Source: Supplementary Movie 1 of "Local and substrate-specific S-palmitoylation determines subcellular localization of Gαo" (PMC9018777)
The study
The authors ask how the G protein subunit Gαo, which is attached to membranes by two fatty acids (N-myristate and the reversible S-palmitate), is distributed between cell compartments. They use short N-terminal sequences of Gαo fused to GFP, in cultured cells.

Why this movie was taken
It tests the role of palmitate removal. Live mouse neuroblastoma Neuro-2a (N2a) cells express Gαo-Nt7-GFP (the first seven residues of Gαo fused to GFP) and MannII-mRFP, a Golgi marker. They are treated with 50 µM Palmostatin B, an inhibitor of the depalmitoylating enzymes acyl protein thioesterase 1 and 2; cycloheximide is present to stop new protein synthesis. Spinning disk confocal, one image per 30 s for 45 min, starting immediately after drug addition, played at 10 frames per second. Two greyscale panels show the same field; they are unlabelled, but the left appears to be Gαo-Nt7-GFP and the right MannII-mRFP. No clock or scale bar is seen in the frames supplied.

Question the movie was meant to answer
Does the distribution of Gαo-Nt7-GFP in the cell change when depalmitoylation is blocked, and if so, where and when?

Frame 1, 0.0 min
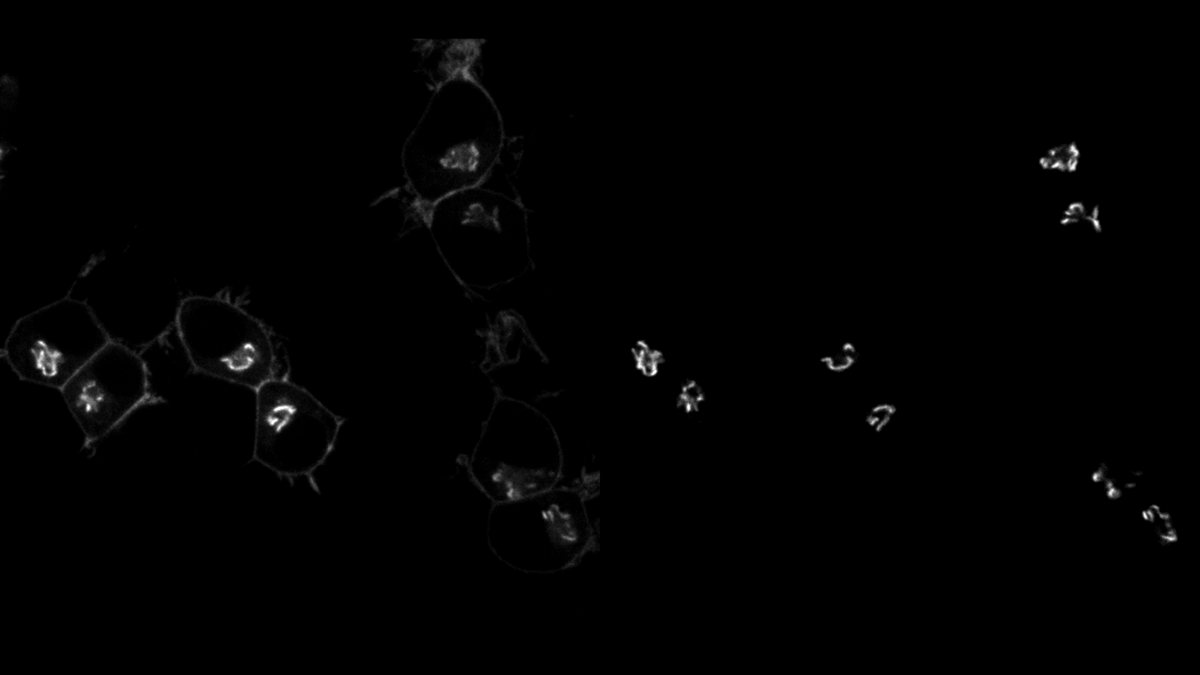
The Gαo-Nt7-GFP peptide in these N2a cells has no receptor- or Gβγ-binding body of Gαo, so its location should mainly reflect its lipids: a permanent myristate on glycine 2 and a removable palmitate on cysteine 3. Work on Ras suggests a cycle (PMC12804145): palmitoyltransferases at the Golgi add palmitate and trap the protein there, vesicles carry it to the plasma membrane, and depalmitoylation lets it move through the cytosol and be recaptured. Myristate alone would probably hold this reporter only weakly. Palmostatin B should block the stripping step, while cycloheximide stops newly made reporter from refilling the Golgi. If the Golgi pool depends on recycling, it should drain, with reporter building up at the plasma membrane or other membranes. Palmitoylation in place could weaken that prediction, because DHHC11 at the plasma membrane can also palmitoylate the Gαo N-terminal peptide (PMC12804145).

At the start, the reporter occupies both ends of this route. It is brightest on juxtanuclear ribbons that match MannII-mRFP in each of the eight or so main cells, and weaker along the cell outlines and fine protrusions; cell–cell contacts look stronger, probably because two membranes lie together. Some haze surrounds the Golgi, perhaps trans-Golgi or endosomal membrane. The nuclei are black, so no large free pool exists, though a faint one would fall below what this display shows. This is effectively the baseline, as the drug has only just been added.

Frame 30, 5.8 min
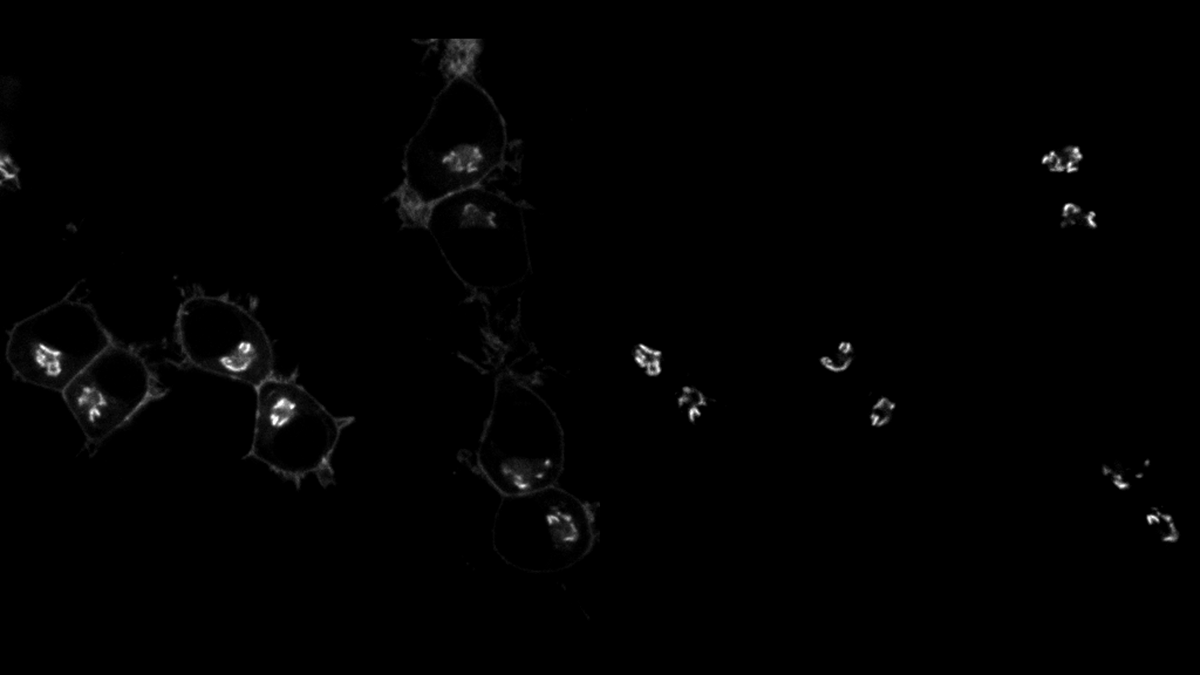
The reporter has not moved between compartments in the first six minutes, but it has begun to brighten. Gαo-Nt7-GFP gains about a tenth in intensity on the MannII-mRFP-positive Golgi (almost nothing in the first and third cells of the left-hand group, about 30% in the lowest cell), while MannII-mRFP gains nothing. In the left-hand group the cytoplasm brightens slightly too and the plasma membrane only a little, so the Golgi keeps its share, about half of the reporter in the section. Reporter and marker still trace the same ribbons, and nuclei stay dark.

A rise under cycloheximide is unlikely to be new protein. Reporter made before the block may still be maturing into fluorescent GFP, which would brighten every pool together; a small optical change could add to it.

The lack of redistribution does not argue against recycling. Palmostatin B must enter the cells and inactivate the thioesterases, and palmitoylated reporter must then leave the Golgi by vesicle traffic.

The cells are moving normally meanwhile. Golgi ribbons bend and compact in both channels, and short, reporter-lined protrusions extend and retract. Local brightening at these sites, such as beside the contact between the upper two cells, probably reflects folded membrane more than newly delivered reporter.

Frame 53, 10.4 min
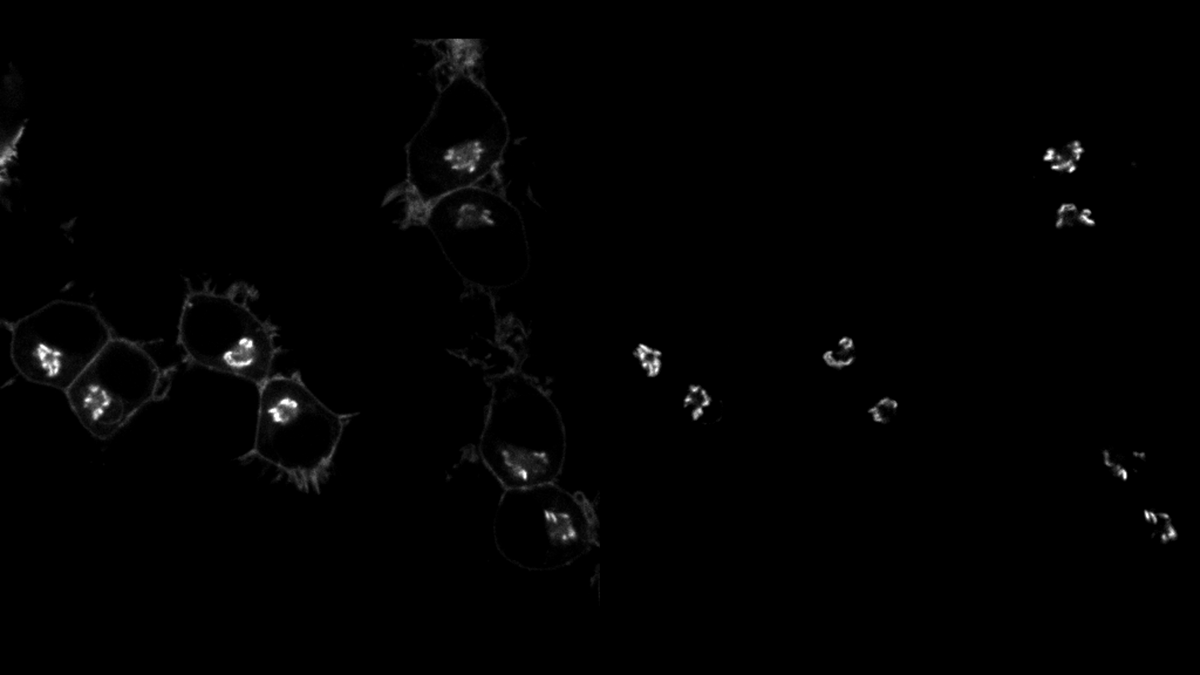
Gαo-Nt7-GFP keeps brightening on the Golgi instead of draining from it. Ten minutes into Palmostatin B, its intensity on the MannII-mRFP ribbons is up by about a quarter in all eight main cells, while MannII-mRFP is unchanged. In the left-hand group the cytoplasm and membranes brighten too, so the Golgi still holds about half of the reporter and little net transfer has occurred. Maturing GFP made before the block would explain a shared rise; better trapping of palmitoylated reporter at the Golgi could contribute, but would by itself raise the Golgi share. Export from the Golgi is still too slow, or still too well balanced by recapture, to show. Nuclei stay dark.

The cell surface is more active than the reporter's distribution. Protrusions and ruffles rise and fold within a minute or two, and reporter-lined loops form at the edges of several cells.

The right-hand cell of the leftmost pair shows faint curved membranes beside its Golgi from about 7 min, which form a clear, nearly closed ring only around 10.4 min. Faint MannII-mRFP beads lie along the same curve, so Golgi-derived tubules or membrane wrapped around a large vesicle are possible, as well as a macropinosome. Its entry from the surface was not seen.

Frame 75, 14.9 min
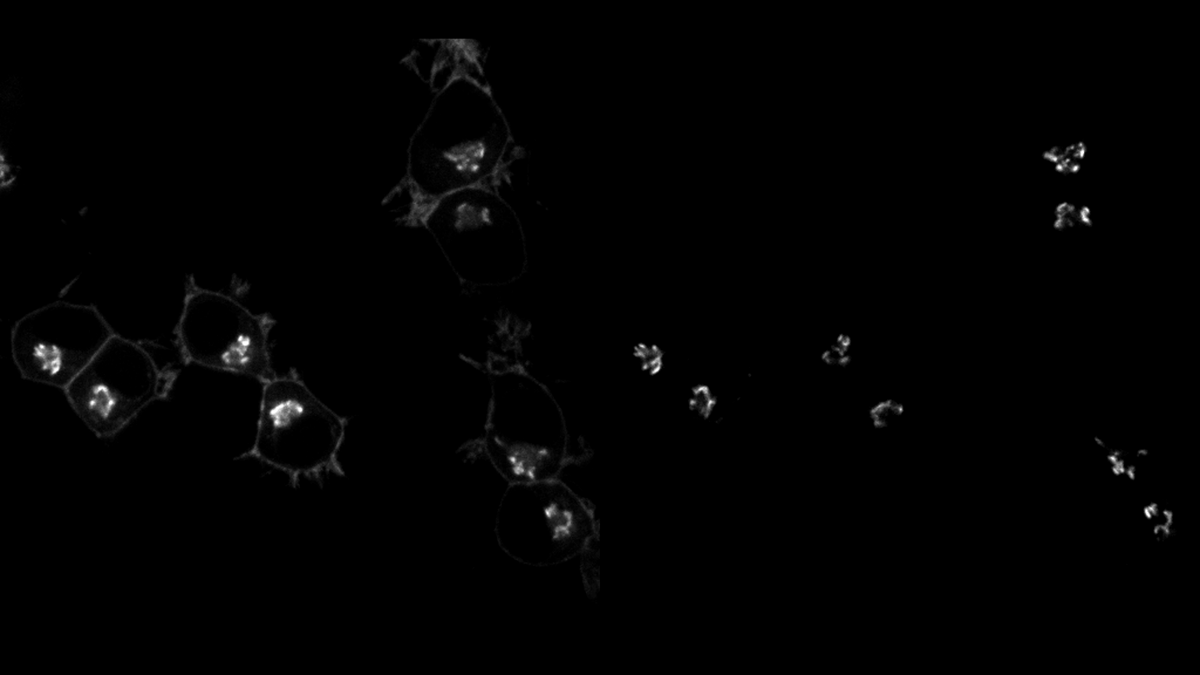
Gαo-Nt7-GFP reaches its highest Golgi level in most cells around now. Intensity on the MannII-mRFP ribbons peaks between about 10 and 15 min in six of the eight cells, a fifth to nearly a half above the start, and is still rising in the lower cell of the leftmost pair and the upper cell of the lower pair. In the left-hand group the Golgi holds about half of the reporter, so there is no drainage yet. Nuclei stay dark and the plasma membrane remains a thin, weaker pool.

A first sign of separation is that reporter fills in between the MannII-mRFP pieces. In the fourth cell of the left-hand group, the space enclosed by the MannII-mRFP arc, dark at the start, is now well filled, and in the lowest cell the reporter also follows the marker slightly less closely. This reporter may sit on trans-Golgi or pericentriolar endosomal membranes, where palmitoylated protein would arrive first on its way out. The upper cell of the left-centre pair shows a more broken Golgi in both channels, so its ribbon has probably reshaped.

The ring beside one Golgi does not last: it is seen whole only around 10.4 min, leaves short arcs, and is lost by about 13 min.

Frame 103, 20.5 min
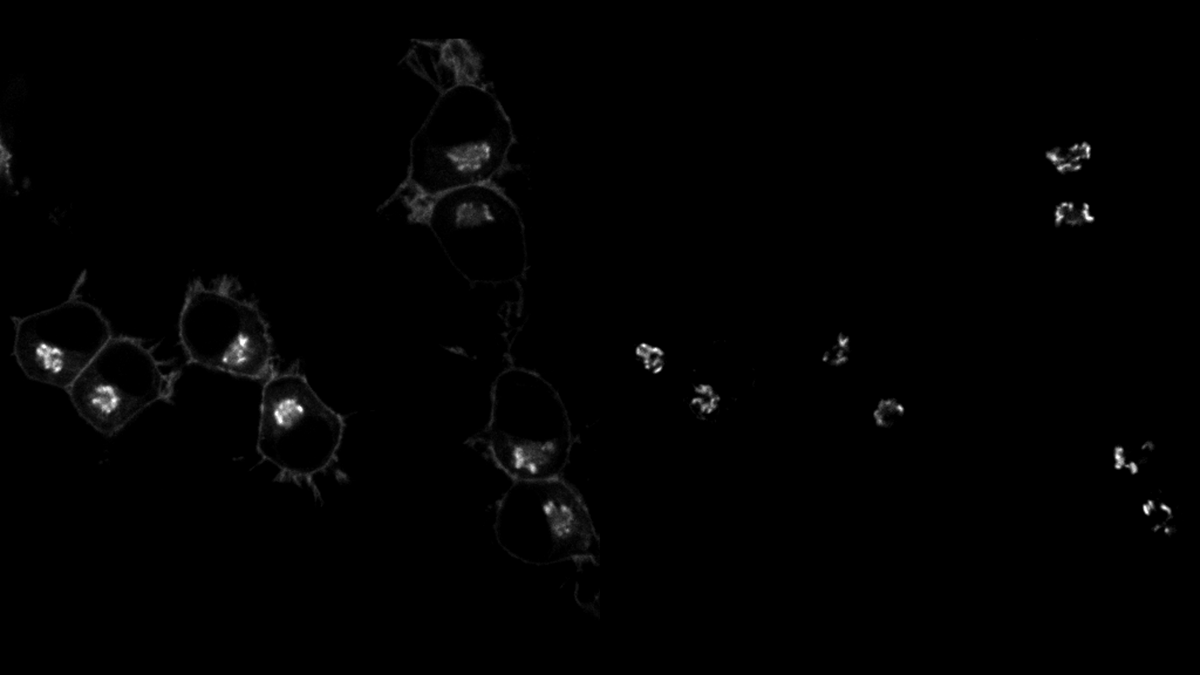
Gαo-Nt7-GFP is starting to leave the Golgi ribbons for membranes around them. In the left-hand group the Golgi share of the reporter slips for the first time, from about 52% at 15 min to 48%, while the cytoplasmic share rises from about 13% to 16% and the total stays level. Haze around the Golgi is stronger in all four of these cells, including the first, so the dark nuclei stand out. Golgi intensity is now past its peak in most cells; the lower cell of the leftmost pair and the upper cell of the lower pair are still near theirs.

Reporter also matches MannII-mRFP less closely in nearly every cell, because it fills the gaps between marker pieces as well as the ribbons. MannII-mRFP stays as sharply patterned as before, which makes a focus change an unlikely cause. This fits palmitoylated reporter no longer being stripped and recaptured, and instead lingering on vesicles, endosomes or other endomembranes; a freely soluble pool is less likely because the nuclei stay dark.

The third and fourth cells show smaller ribbons in both channels, so remodelling or movement in the section contributes there. The plasma membrane has not clearly brightened; the fringe on the third cell at 19.5 min is a new ruffle, with more membrane folded there.

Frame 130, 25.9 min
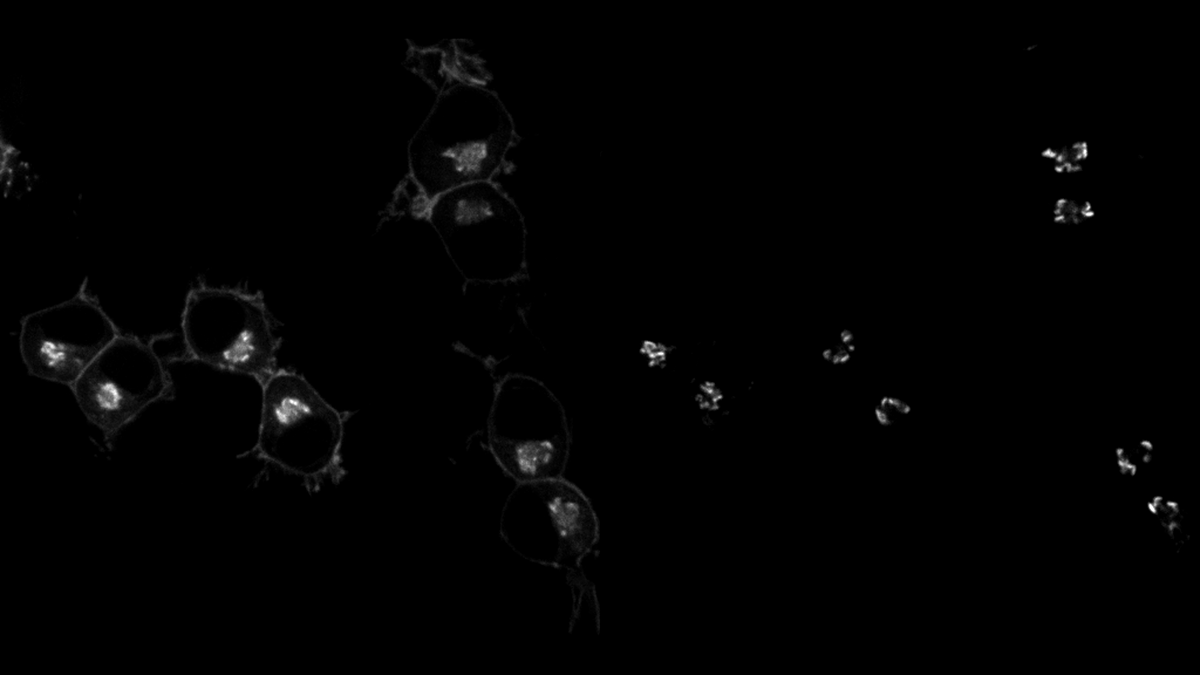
Gαo-Nt7-GFP is loosening its hold on the Golgi ribbons across the field, not only in the right-hand cells. Golgi intensity is falling in seven of the eight cells, and the reporter has gone from ribbons to a more even, grainy patch while MannII-mRFP keeps its crisp pieces. The mismatch is similar in the upper pair, the lowest cell and the second to fourth cells of the left-hand group; only the first cell still shows reporter and marker closely matched. Because the marker keeps its contrast, defocus is an unlikely explanation. The reporter is probably shifting onto trans-Golgi or endosomal membranes among the ribbons, as expected if palmitoylated protein leaves and is no longer stripped and recaptured.

The perinuclear haze continues to grow. In the left-hand group the Golgi share is down to about 44%, and the cytoplasm and cell contacts have gained while the total has not dropped, so the reporter is moving rather than bleaching. A faint patch without MannII-mRFP appears beside the first cell's Golgi from about 24 min.

Nuclei stay dark, and the free cell edges have not brightened. Thin protrusions now span the gap between the second and third cells, showing that surface motility continues.

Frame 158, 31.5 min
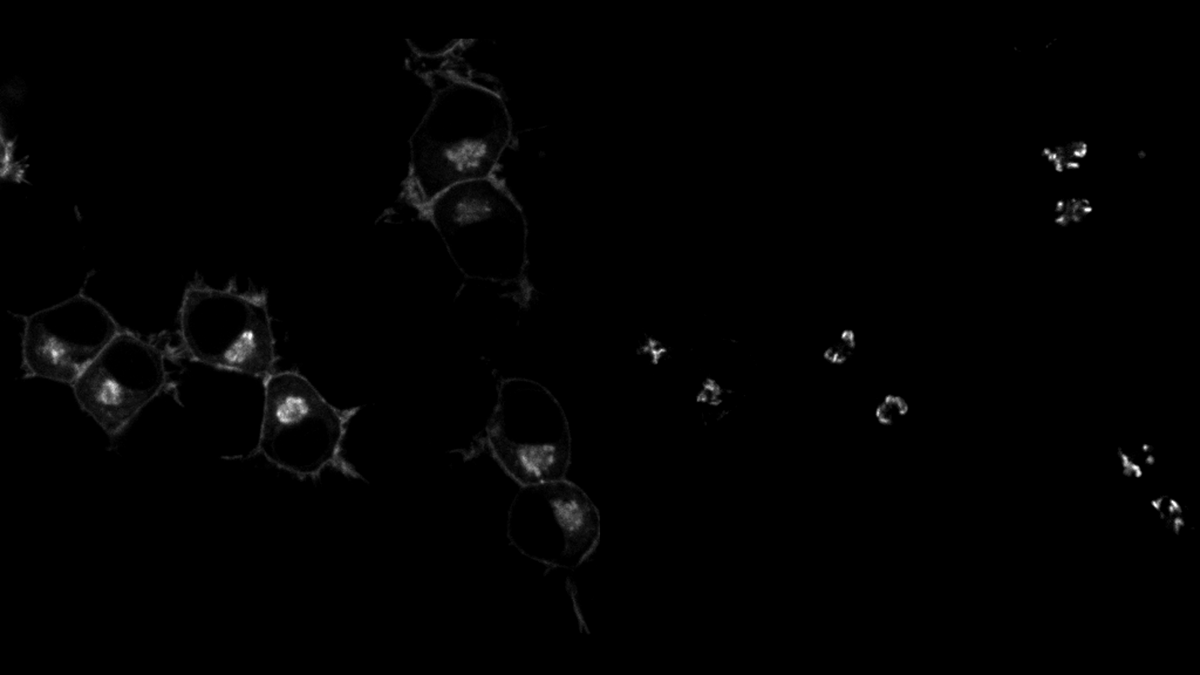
Gαo-Nt7-GFP keeps leaving the Golgi, which now holds just under two fifths of the reporter in the left-hand group. In the fourth cell, MannII-mRFP forms a hollow ring while the reporter makes a rounded patch that fills its centre, so the reporter occupies membranes the marker lacks, probably trans-Golgi or pericentriolar recycling endosomes. The first cell, the slowest to change, is softening too: its bright ribbon becomes grainy with haze around it. Its MannII-mRFP also shrinks, so remodelling or movement in the section contributes there.

This fits palmitoylated reporter leaving the cisternae and spreading through post-Golgi membranes, because it can no longer be stripped and recaptured. The change is slow and partial: the Golgi region is still the brightest site, nuclei stay dark, and free cell edges have not clearly brightened, although the contact between the leftmost pair is brighter than before.

Two local pools lack MannII-mRFP. The first cell's patch moves from beside its Golgi toward the contact with its neighbour, and could be clustered endosomes or folded contact membrane. In the upper cell of the lower pair, a small reporter-lined ring appears beside the nucleus at about 30 min, probably an enlarged endosome or macropinosome.

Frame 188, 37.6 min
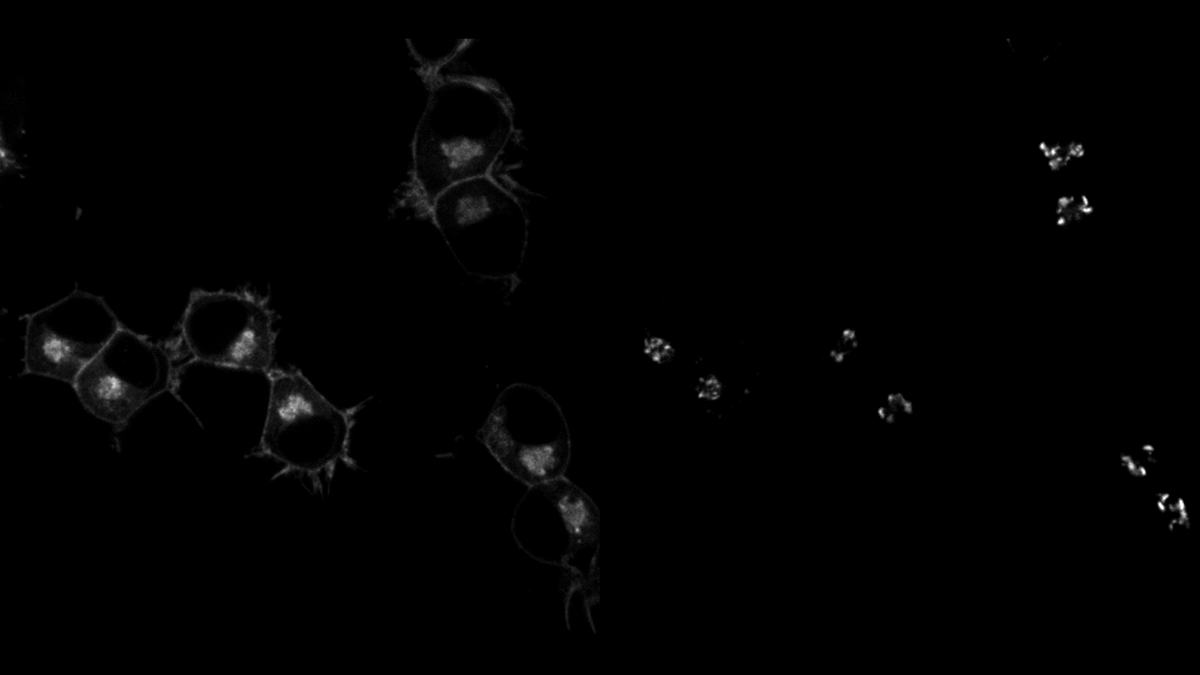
Gαo-Nt7-GFP continues its shift from ribbons to broader juxtanuclear and cytoplasmic membranes, now plainly in every cell. In the left-hand group the Golgi share is down to about a third, the cytoplasmic share has risen to about a fifth, and total reporter is unchanged. In the upper pair it forms smooth, blurred patches while MannII-mRFP stays in crisp pieces, so it probably occupies trans-Golgi or endosomal membranes between the cisternae. The first cell has joined the others: its Golgi recovers some brightness after the dip at 31.5 min, but the reporter there is a soft patch, dimmer than at the start, that matches the marker less and less. In the fourth cell the MannII-mRFP ring also fragments, so remodelling contributes.

The upper cell of the lower pair fills the cytoplasm beside its nucleus with a cluster of small reporter-lined rings by about 33 min, none carrying MannII-mRFP. Enlarged endosomes or macropinosomes bearing plasma-membrane reporter would look like this, and the cluster is still there at 37.6 min.

Nuclei stay dark. The contact between the leftmost pair remains brighter than before, partly because the cytoplasm beside it is brighter, but free edges have not clearly gained. Protrusions still remodel, including a long one extending from the second cell. Blocking depalmitoylation thus appears to favour gradual dispersal over release into the cytosol.

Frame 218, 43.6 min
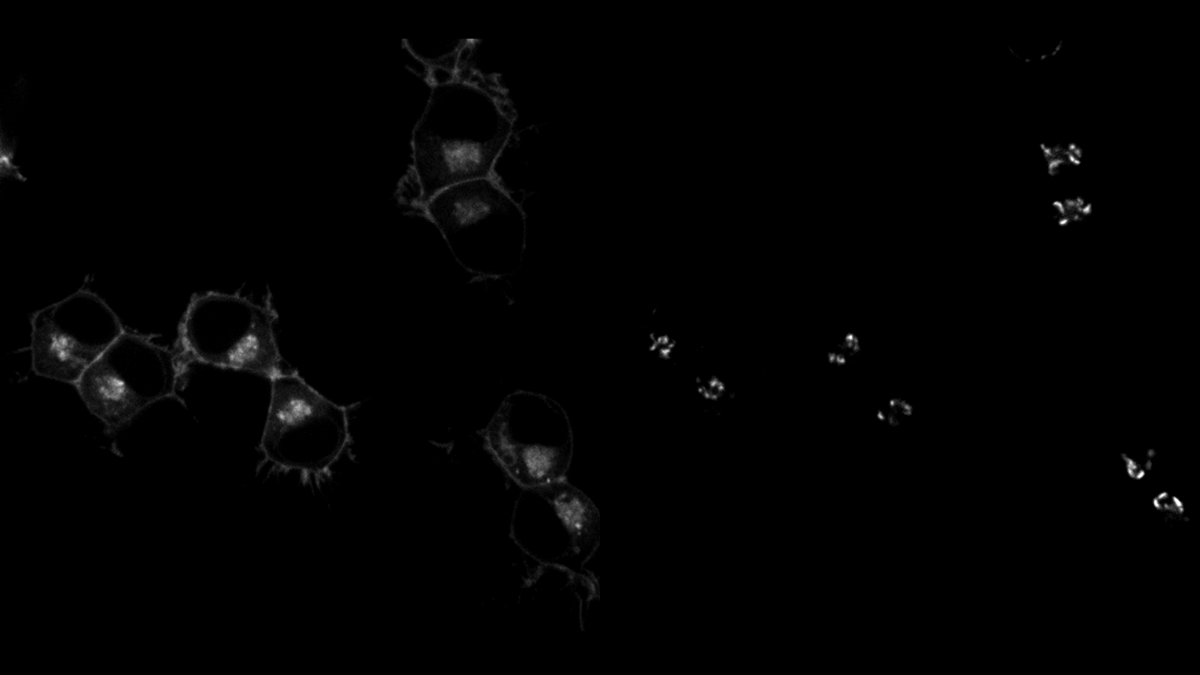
Gαo-Nt7-GFP has now lost its ribbon pattern in every cell, though the Golgi region is still its brightest site at 44 minutes. The clearest separation is in the lowest cell, where MannII-mRFP compacts into a small ring from about 41.6 min while the reporter remains a larger grainy patch inside and beyond it, probably on trans-Golgi or recycling endosomal membranes. The upper pair keeps diffuse patches around crisp MannII-mRFP. The left-hand group does the same: its reporter forms soft, granular patches while the marker persists as smaller, sharp pieces, and the Golgi share levels off at about a third.

The upper cell of the lower pair keeps its cluster of reporter-lined rings beside the nucleus. Individual rings change from one minute to the next, with especially clear ones at 38.6 and 40.5 min, but the cluster persists and lacks MannII-mRFP. This points to a standing population of enlarged endosomes or macropinosomes in this one cell.

Nuclei stay dark, while protrusions fold and retract. The contact between the leftmost pair is still about a third brighter than early on, partly from brighter cytoplasm beside it; free edges change little in most cells, with the third cell somewhat brighter. Slow, partial dispersal fits impaired depalmitoylation and recapture, but without an untreated comparison here, the drug's contribution remains inferred.

